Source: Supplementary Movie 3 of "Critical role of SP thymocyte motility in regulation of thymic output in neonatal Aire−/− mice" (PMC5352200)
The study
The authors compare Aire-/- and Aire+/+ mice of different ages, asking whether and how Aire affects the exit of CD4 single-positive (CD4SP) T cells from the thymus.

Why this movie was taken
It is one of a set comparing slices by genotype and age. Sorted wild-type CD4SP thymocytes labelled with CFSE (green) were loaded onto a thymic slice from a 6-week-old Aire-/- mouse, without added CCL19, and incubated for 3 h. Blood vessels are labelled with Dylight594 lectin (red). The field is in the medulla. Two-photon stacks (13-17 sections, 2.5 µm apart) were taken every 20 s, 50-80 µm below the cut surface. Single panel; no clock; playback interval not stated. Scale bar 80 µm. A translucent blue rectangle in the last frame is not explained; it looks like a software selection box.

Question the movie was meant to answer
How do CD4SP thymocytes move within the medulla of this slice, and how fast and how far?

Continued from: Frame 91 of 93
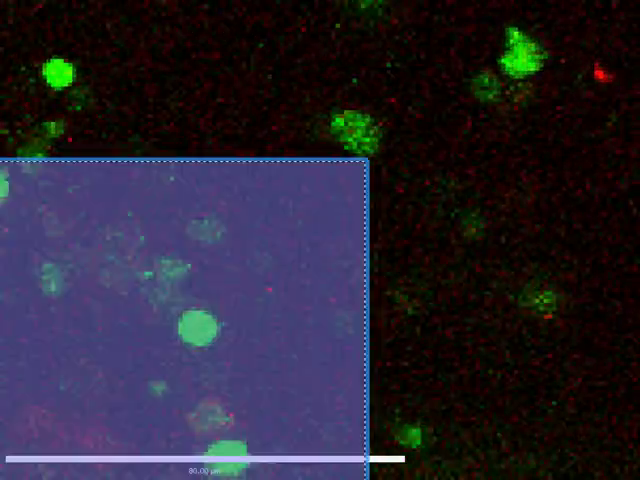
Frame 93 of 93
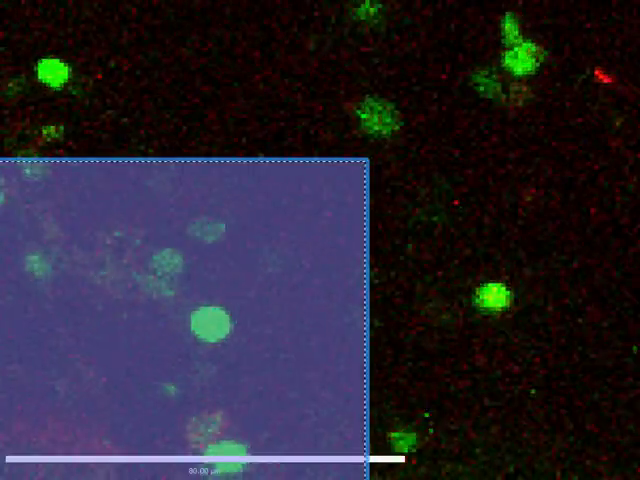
The CD4SP thymocytes retrace two recorded steps and add nothing new: frames 92 and 93 match frames 89 and 90 in every cell outside the overlay. The CFSE-bright cell again appears on the right about 7 µm from the faint one and moves 3 µm on, the large dim cell again waits and then moves over 5 µm, and the former runner again lengthens its lobe. This is one sequence shown twice, not repeated behaviour by the cells. The recorded biology ends at frame 90, about 29.7 min after the start if frames are 20 s apart.

Overall, the movie shows individual, stop-and-go crawling with frequent turns, brief contacts and moves in depth, but no shared chemotactic direction and no vessel exit. In the lower left part of the field, slow tissue deformation also carries cells along, so slow creeping there is not necessarily crawling. An Aire effect on motility needs the matching Aire+/+ slice.

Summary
Wild-type CD4SP thymocytes crawl individually through a medulla that the background describes as Aire-deficient. In a normal thymus, such cells are known to interact with medullary stroma before S1P1-guided exit. Here they move in stop-and-go bouts, turning often and meeting briefly. Assuming one 20 s stack per frame, a left-hand cell runs about 13 µm at 8-9 min, while the cluster on the right repeatedly forms, separates and changes depth. The central bright cell mostly repolarises locally until about 19 min, runs about 17 µm in 100 s before 21 min, then slows. The large dim cell migrates later, at 25-29 min.

The lower central round cell ends about 13 µm from its start, but much of this is tissue movement: a faint stromal patch beside it shifts about 8-9 µm in a similar direction, whereas the lectin spot shifts only 2-3 µm. Bright bodies in the field fall from about 12 to 5 while the lectin spot keeps its brightness; cells leaving in depth or sideways, tissue deformation and bleaching could all contribute. Frames 91-93 repeat 88-90, leaving about 30 min. No vessel exit is seen.

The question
Largely answered within the plane, for this one slice. Automated flat tracks of about 30 bright bodies have a median speed near 5 µm/min (middle half 3.6-5.8) and a low ratio of net to total path, about 0.24. The fixed lectin spot reads 0.7 µm/min and the nearly still lower central cell 2.4 µm/min, so the low end is partly noise and tissue motion. Runs are faster: the central cell reaches about 12 µm/min at 19-21 min, with single steps up to 8 µm. From frames 25 to 58 it crawls over 60 µm for under 9 µm net, but it gains about 39 µm from frames 25 to 90 (22 min, or 1.8 µm/min). Flat tracks miss moves in depth (frames 19, 46), and swapped identities can inflate steps. In other slices, post-selection thymocytes are reported at 12-16 µm/min (PMC4528182), but by other methods.

The numbering of the six movie files fits this being Movie 3. The next file, probably the 6-week Aire+/+ slice, gives a similar median, 5.0-5.4 µm/min. One slice each cannot show or exclude an Aire effect; replicate 3D tracks are needed.

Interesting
1. The central thymocyte switches from confined repolarisation to a run and back (frames 25-76), while fixed marks in the tissue move less than 1 µm during the run. It may alternate between antigen scanning and relocation. I am confident of the switch, not its cause. Long 3D tracking with calcium and F-actin reporters, with MHC II or CCR7 blockade, could test this.

2. Some CFSE-bright cells on the right carry strong lectin-channel signal, while bright cells on the left do not (frames 25, 39). The excess is about three to four times greater even where the CFSE display is not saturated, so bleed-through alone is doubtful; lectin uptake or autofluorescence could explain it, and these may not be ordinary loaded thymocytes. Colour smearing by compression keeps confidence low. The companion 6-week slice has such cells too. Single-label controls, unsaturated data and spectral unmixing would decide.

3. The lower central and lower-edge cells creep the same way as the stroma (frames 1-90), and from frame 76 to 88 the lower central cell moves almost exactly with it (3.7 against 3 µm). The lower left tissue is therefore deforming and carrying cells; about 6 µm of the lower central cell's path remains unexplained and could be slow crawling. I am fairly confident of the deformation, less so of the remainder. Labelled stroma would separate the two.

